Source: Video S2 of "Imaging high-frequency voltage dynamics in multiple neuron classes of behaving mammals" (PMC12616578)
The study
The authors build optical instruments (TEMPO) that record membrane voltage from genetically chosen neuron types in mice. One is a wide-field mesoscope that images the cortex through a glass window in a head-fixed mouse.

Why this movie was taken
It is a high-speed recording (about 300 frames per second, narrowed field) of neocortex, most likely under ketamine-xylazine anaesthesia. The voltage indicator ASAP3 is in one cell class, either parvalbumin interneurons or layer 2/3 pyramidal cells (the file does not say which); a reference fluor, mRuby2, is used to remove blood-flow and motion artifacts. Top map: "Raw" signal. Middle map: same data filtered to 35-100 Hz (gamma). Colour is -ΔF/F: red depolarised, blue hyperpolarised; the two maps have different colour ranges. Black lines outline cortical areas; V1, S1 and M1 are labelled. Anterior is right, medial is up. Bottom: raw and filtered traces, coloured to match the red and blue crosses. Clock in ms, 1 to 697; scale bars 1 mm and 100 ms.

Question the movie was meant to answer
How do slow and gamma-band voltage signals vary across the cortex in space and time, and how do they relate to each other?

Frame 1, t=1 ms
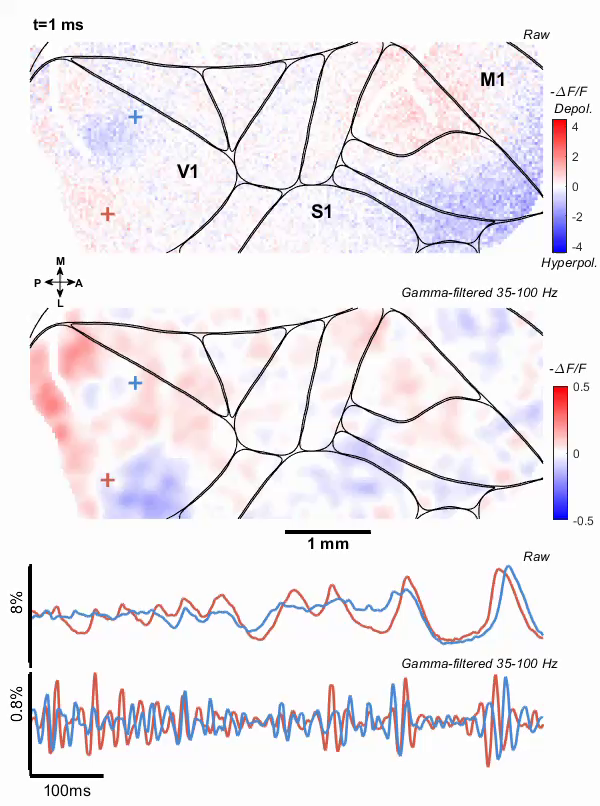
Layer 2/3 pyramidal cells and parvalbumin (PV) interneurons form linked excitatory and inhibitory circuits across the mouse neocortex. One of these classes carries ASAP3, which dims on depolarisation, so each pixel reports the averaged membrane voltage of many cells and their processes, probably dominated by shared synaptic potentials. From other work, ketamine-xylazine anaesthesia drives slow alternation between depolarised, active Up states and quiet Down states, while fast-spiking PV cells pace gamma by rhythmically inhibiting pyramidal cells. The recording asks whether gamma rides on the slow depolarisations, and whether both travel across cortex.

At 1 ms the cortex shares no single state. Cells beside M1 are mildly depolarised while those in the anterolateral region, around the S1-M1 border, are hyperpolarised. V1 is itself divided, weakly depolarised laterally and hyperpolarised in a posteromedial patch. Gamma follows a different map: posterior V1 is in a depolarised phase beside an opposite-phase patch nearly 1 mm wide in lateral V1, so neighbouring populations are out of step.

The traces, already drawn for the whole clip, show small early slow fluctuations but sizeable gamma at two V1 sites about 1.2 mm apart. Large slow waves come later, the last two with gamma bursts, and the final one reaches the lateral site first.

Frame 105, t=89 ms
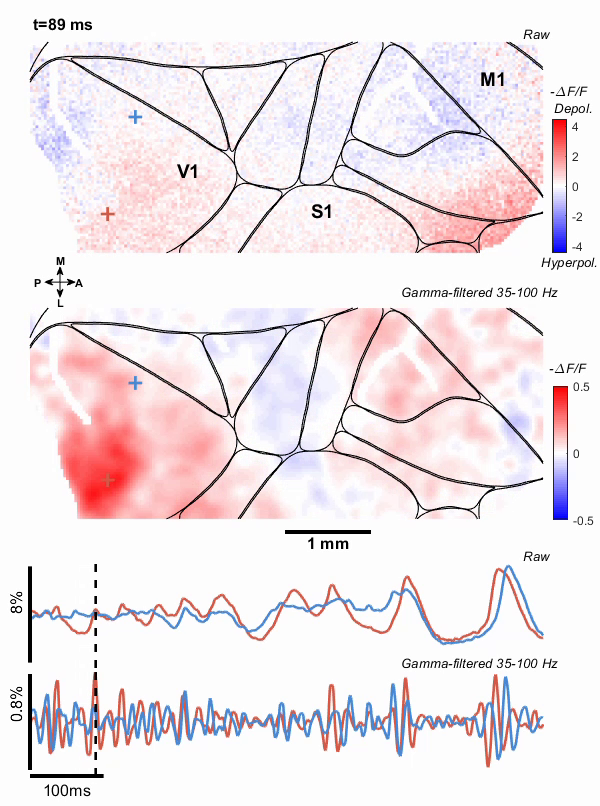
Slow voltage and gamma occupy different parts of the cortex over these 88 ms. Anterolaterally, the labelled cells swing from hyperpolarised to strongly depolarised. Depolarisation builds first in lateral S1 and extends anteriorly by about 60 ms, consistent with recurrent excitation recruiting neighbours, though separate thalamic drive could produce the same order. Cells beside M1 go the other way, becoming mildly hyperpolarised.

Lateral V1 dips into a local trough at about 60-76 ms, which the medial site barely shares, then recovers abruptly. At 89 ms this population reaches one of its largest gamma peaks, while its slow voltage is only slightly depolarised; the fast recovery may itself add to the filtered peak. Gamma remains weak in the strongly depolarised anterolateral region, so depolarisation alone does not set its strength. Local inhibitory circuits probably matter too.

V1's gamma phase alternates between broadly shared, at 31 ms, and split between medial and lateral populations, at 45 ms, so their synchrony is transient.

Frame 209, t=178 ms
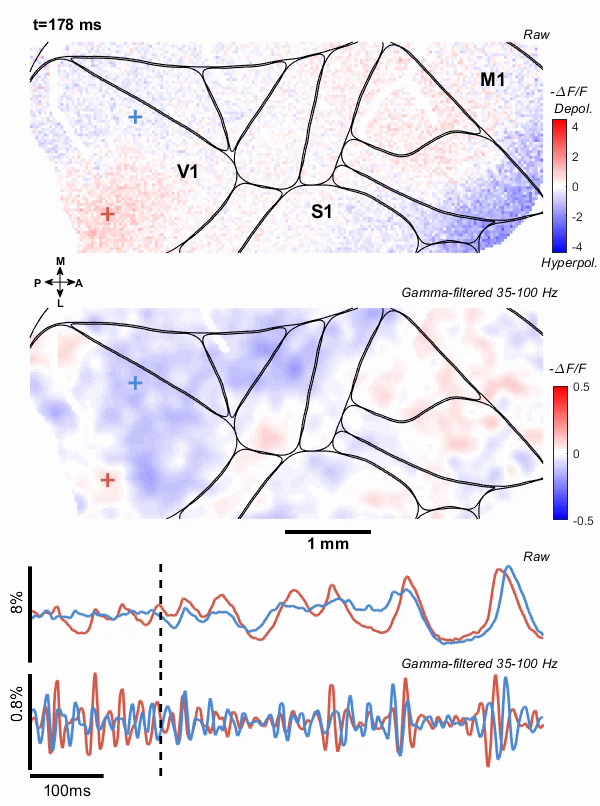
The anterolateral cells, around the S1-M1 border, complete a full swing. They stay strongly depolarised to about 103 ms, lose this by 120 ms, and are deeply hyperpolarised by 147-178 ms. Cells beside M1 end mildly depolarised, again taking the opposite sign. The swing takes roughly 160 ms, equivalent to about 6 Hz if it repeats, which is faster than the roughly 1 Hz Up-Down alternation of ketamine-xylazine anaesthesia (PMC4315041). Awake mouse visual cortex also makes rhythms near 5 Hz (PMC12894671), so the animal's state is uncertain; residual heartbeat, about 6 Hz in deeply anaesthetised mice (PMC5401891), is possible too. Loss of excitatory drive, synaptic inhibition or potassium currents could end the depolarisation; the averaged voltage cannot separate them.

V1 follows its own course. Lateral V1 keeps making gamma peaks about 20 ms apart, near 48 Hz: they shrink after 89 ms, rebound at 126 ms during a local depolarisation, then decline. Hyperpolarised gamma patches appear in central V1 at 120 ms and at the lateral site at 164 ms, and both have matching patches in the raw voltage, so they are local fast fluctuations rather than only products of filtering. Medial and lateral V1 are out of phase at 147 ms, share a hyperpolarised phase at 160 ms, and split the opposite way at 164 ms, suggesting partly independent local circuits or a changing phase lag between them.

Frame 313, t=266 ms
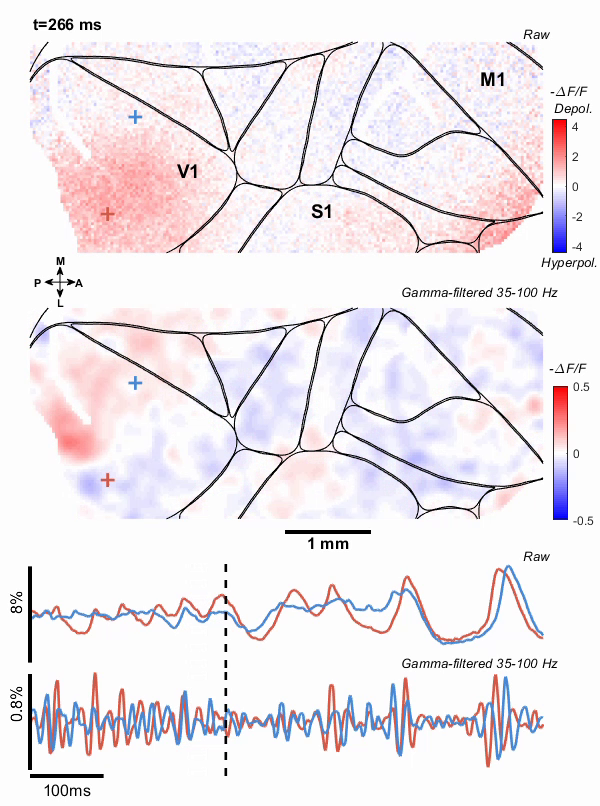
The anterolateral cells begin a second slow cycle, with their depolarised peaks roughly 165 ms apart, which supports a rhythm near 6 Hz. Its spatial order differs this time: cells beside M1 are depolarised at 208 ms, the depolarisation spans both regions by 222 ms, and it then concentrates anterolaterally at 235-252 ms as the cells beside M1 return to baseline. The opposite signs noted earlier may therefore reflect a phase lag, as in a travelling wave, rather than mutual suppression; sequential thalamic drive remains possible.

Medial V1 dips at about 185-201 ms and recovers by 208 ms, when V1 and neighbouring areas briefly share a depolarised gamma phase. Common input or transient coupling of inhibitory networks could align them. That alignment is lost by 235 ms, and a small posterior V1 patch reverses phase by 266 ms. Lateral V1 reaches its largest slow depolarisation so far near 260 ms, yet its gamma is weak, showing again that depolarisation alone is not enough.

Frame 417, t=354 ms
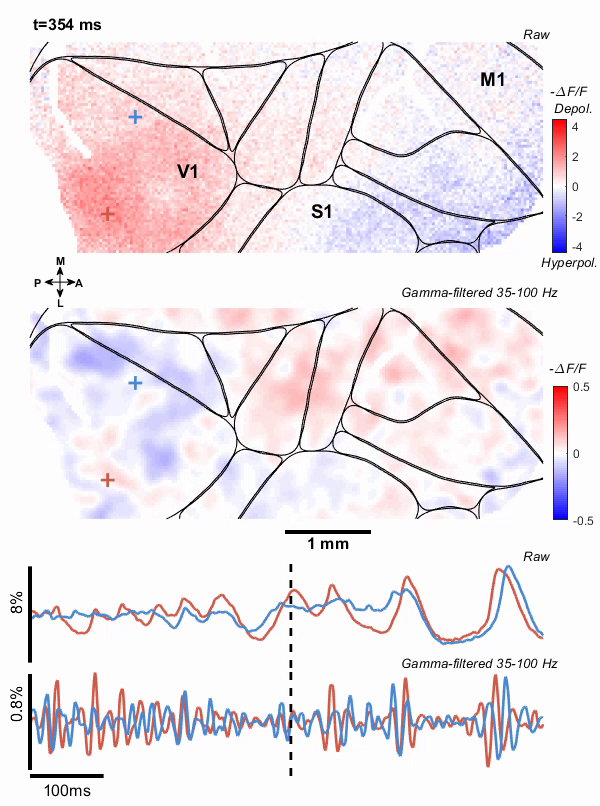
V1 passes through its deepest hyperpolarisation so far, and the fall sweeps from medial to lateral. Posteromedial cells fall first at 279 ms, most of V1 follows by 296 ms, and the trough is deepest in central and lateral V1 at 310-324 ms. A lag of about 11-14 ms over 1.2 mm gives roughly 0.1 m/s, within the 0.05-0.15 m/s measured for lateral spread in mouse V1 (PMC4521781), though staggered thalamic input could look the same. Recovery has a different geometry: depolarisation closes in from the medial, posterior and lateral sides, leaving a shrinking hyperpolarised island in central V1 at 341 ms before V1 is broadly depolarised at 354 ms. The trough probably reflects loss of shared excitatory drive, inhibition or both.

V1 gamma stays weak during the trough and returns with the recovery. A depolarised phase spans V1 at 341 ms, strongest medially, and a hyperpolarised phase at 349 ms, strongest in central V1, the last part to recover.

Anterolateral cells run nearly opposite to V1. Their depolarisation retreats into lateral S1 before hyperpolarisation returns at about 340-354 ms, some 170 ms after the last trough, so the rhythm near 6 Hz persists through a second cycle.

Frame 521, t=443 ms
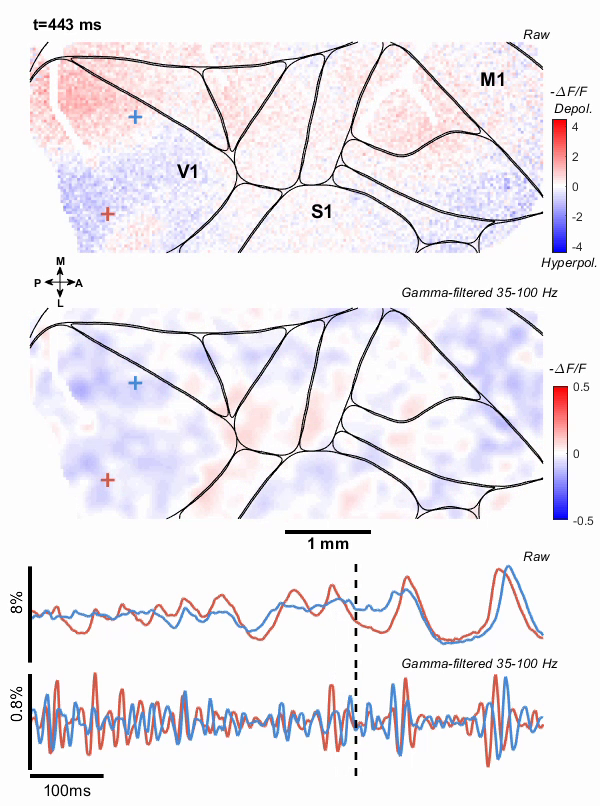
V1 now makes two depolarisations about 50 ms apart, peaking near 360 and 411 ms, and each carries a gamma burst with a different layout. The first burst, at 358-361 ms, centres on central V1 and is only half as strong at the lateral site as the second. At 401 ms lateral and central V1 are in a strong hyperpolarised gamma phase; by 411 ms both flip to a depolarised phase as the slow voltage peaks, and by 419 ms they flip back. That cycle of about 17 ms (near 58 Hz) is consistent with a brief round of excitation and PV-mediated inhibition. A smooth depolarisation of this shape would give only about a quarter of the filtered swing, so the fast component is mostly real. Similar slow depolarisations can therefore engage gamma in different parts of V1, probably because local circuits are recruited differently.

Posteromedial V1 lags: it is hyperpolarised at 385-398 ms, holds the opposite gamma phase to lateral V1 at 420 ms, joins the depolarisation fully by 429 ms, and stays depolarised at 443 ms while lateral V1 has become hyperpolarised. This lateral-first order reverses the earlier medial-first sweep, so V1 has no fixed direction of spread.

Anterolateral cells swing only weakly, mildly depolarised at 398 ms and mildly hyperpolarised by 443 ms, so their rhythm is fading.

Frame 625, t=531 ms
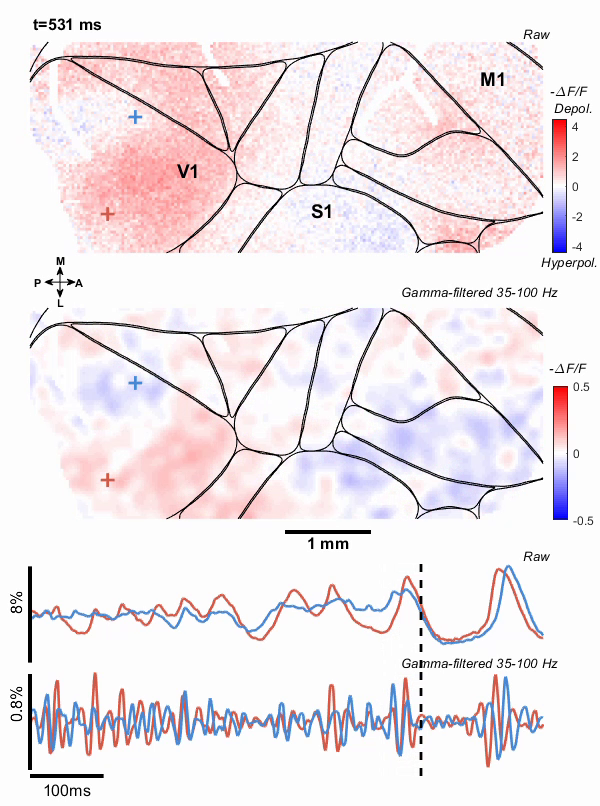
V1 goes from a local quiet phase into its largest shared depolarisation so far, with gamma bursting around the transition. Lateral and central V1 stay hyperpolarised at 456-487 ms while posteromedial cells remain depolarised. By 500 ms depolarisation closes in from the medial side and the lateral edge, and by about 513 ms it fills V1, strongest in the region recruited last. Recurrent excitation converging on rested cells could do this, as could patterned thalamic input.

Gamma keeps nearly one phase across V1 while its strength moves with recruitment. The depolarised phase at about 493 ms is strongest medially, the trough at about 503 ms spans V1, and the next depolarised phase, at about 510 ms, is strongest in lateral and central V1. Lateral and central cells reverse again by about 520 ms despite strong slow depolarisation. This cycle of roughly 17 ms (near 58 Hz) fits fast inhibition following excitation; at the lateral site the steep rise alone would account for only about a quarter of it.

The depolarisation is brief, retreating medially first by 531 ms as gamma weakens. Lateral S1 depolarises earlier, at 473-487 ms, and is mildly hyperpolarised by 531 ms, so the areas still follow different timing.

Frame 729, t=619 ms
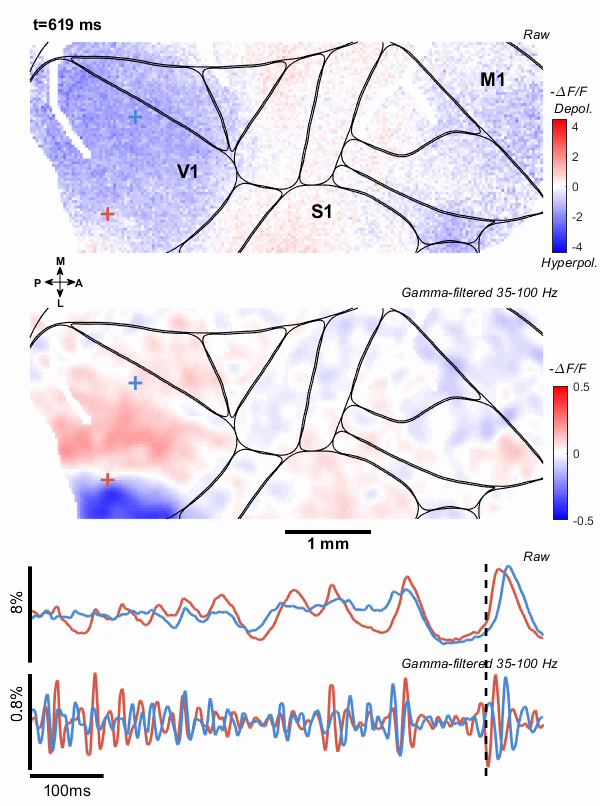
V1 drops into its most widespread and longest hyperpolarisation so far. Its central and lateral cells fall about as far as in the trough near 310 ms, but medial V1 and the areas along its medial border now go much deeper. Medial cells fall first by 545 ms, the trough holds at 562-589 ms, and recovery is slow. Shared synaptic drive is probably withdrawn, as in a Down state; but with V1 strongly hyperpolarised for only about 70 ms, the trough of a faster slow rhythm fits as well. Gamma stays weak in V1 until about 589 ms, so although depolarisation does not guarantee gamma, these circuits seem to need some ongoing excitation to generate it.

The quiet is regional but not confined to visual areas: a separate patch of cells beside M1 hyperpolarises at about 556-584 ms, whereas S1 dips only slightly and is mildly depolarised by 609 ms. A small anterolateral patch stays depolarised until about 580 ms.

The next activation starts at V1's lateral edge, which returns to near baseline by 619 ms while medial cells remain hyperpolarised. Gamma there flips from a depolarised phase at 606 ms to a strong hyperpolarised one at 619 ms, as a depolarised band appears just medially. This suggests gamma phase moving medially with the recruitment front, through horizontal connections or staggered thalamic input, although filtering the abrupt slow upstroke could itself create a preceding trough.

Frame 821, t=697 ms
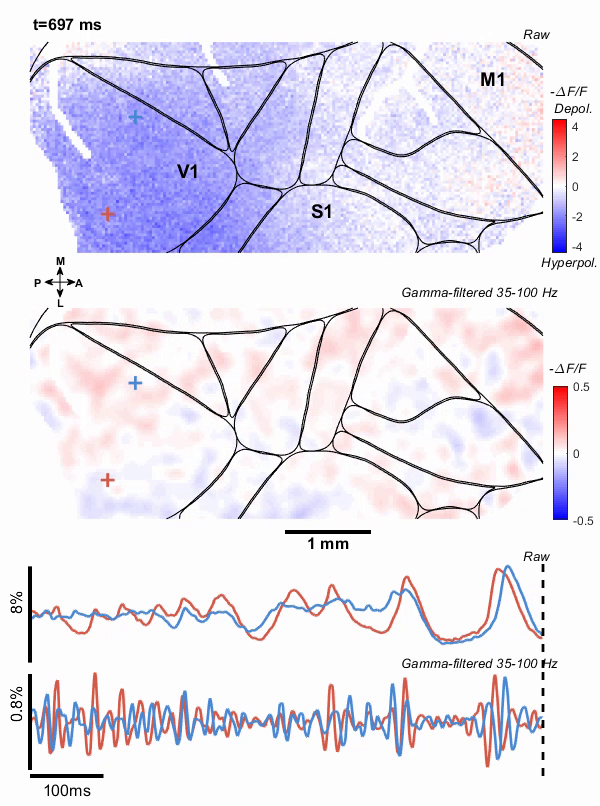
A wave of depolarisation crosses V1 from lateral to medial, the largest in the clip. Lateral cells are strongly depolarised at 633 ms while medial cells are only near baseline. The wave fills V1 by 646 ms, and repolarisation follows the same path, leaving only the areas along V1's medial border depolarised at 684 ms. By 697 ms V1 is again deeply hyperpolarised. The roughly 13 ms lag over 1.2 mm gives about 0.09 m/s, which fits recurrent excitation spreading through horizontal axons, with inhibition and potassium currents probably ending it; staggered thalamic input remains possible. S1 responds only mildly.

Gamma travels with this wave. Lateral and medial populations hold opposite phases and swap at 633, 646 and 658 ms, because the travel lag is about half a roughly 25 ms cycle (40 Hz). Gamma fades by 670-684 ms, so it clusters around recruitment. PV-mediated inhibition could pace it, but the smooth raw rise suggests filter ringing contributes.

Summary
Cortical neurons excite one another through local and horizontal axons, while PV interneurons provide fast inhibition and, in other work, pace gamma. ASAP3 reports the averaged voltage of one cell class, probably mostly shared synaptic potentials, so the movie cannot separate excitation from inhibition.

Until about 150 ms, V1 showed small slow fluctuations but large, local gamma. Cells around the S1-M1 border meanwhile swung from hyperpolarised (1 ms) to depolarised (89 ms) and back (178 ms), then repeated this at about 6 Hz, fading by 400 ms. V1's slow swings then grew. Hyperpolarisation swept medial to lateral at 279-324 ms, and depolarisations peaked near 360, 411 and 513 ms. After a regional, perhaps Down-like, hyperpolarisation at 562-589 ms, the largest depolarisation crossed V1 lateral to medial at 633-646 ms. V1 was deeply hyperpolarised again by 697 ms. Recurrent excitation could drive these waves and inhibition or potassium currents end them, but staggered thalamic input remains possible.

The brain state is uncertain. A companion recording from this study shows one large Up-like depolarisation, lasting about 170-190 ms at mid-height in V1. The faster, regional swings here differ from the roughly 1 Hz cycle of ketamine-xylazine anaesthesia (PMC4315041) and partly resemble the 5 Hz rhythms of awake visual cortex (PMC12894671).

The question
The movie answers this partly. Slow voltage clearly varies by region: at 178 ms lateral V1 is depolarised while anterolateral cells are hyperpolarised, and at 562-589 ms V1 is deeply hyperpolarised while S1 stays near baseline. Waves take roughly 11-14 ms to cross 1.2 mm of V1, about 0.1 m/s, as in other mouse V1 work (PMC4521781). Gamma is patchier, switching between shared phase (208, 341-349, 503 ms) and split phase (45, 147, 420, 633-658 ms).

Their coupling changes. Before 180 ms, gamma strength barely follows slow voltage at the two marked V1 sites (correlation about 0.2); after 330 ms it follows it across V1 (about 0.7), with bursts at 349-361, 411, 493-510 and 633-658 ms and near silence at 562-589 ms. Exceptions include weak gamma at 260 ms despite depolarisation and strong gamma at 89 ms with little. One short clip cannot establish a rule. Filtering a smooth wave could produce over half of the lateral gamma in the last event, but only about a quarter at the lateral site at 411 and 510 ms.

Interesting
1. V1 waves change direction: the fall at 279-310 ms is medial first, depolarisations at 411-429 and 633-646 ms are lateral first, and those at 330-349 and 500-513 ms converge on central or lateral V1. The starting site may depend on which cells are most excitable. I am confident of the order, not the cause. Silencing visual thalamus, or optogenetically starting waves at chosen sites, would separate cortical spread from thalamic timing.

2. V1 may have two gamma regimes: local gamma on small slow fluctuations before about 150 ms, and bursts tied to later depolarisations. Confidence is moderate for both, except for the last burst, where filter ringing is large. Suppressing PV cells while recording pyramidal voltage over many cycles would test this.

3. V1's largest wave follows its longest, most widespread hyperpolarisation, so rest might restore synapses or ion channels and allow stronger recruitment. This is speculative, from one event. Relating the duration of quiet periods to the next wave's amplitude over many cycles, then prolonging them optogenetically, would test it.

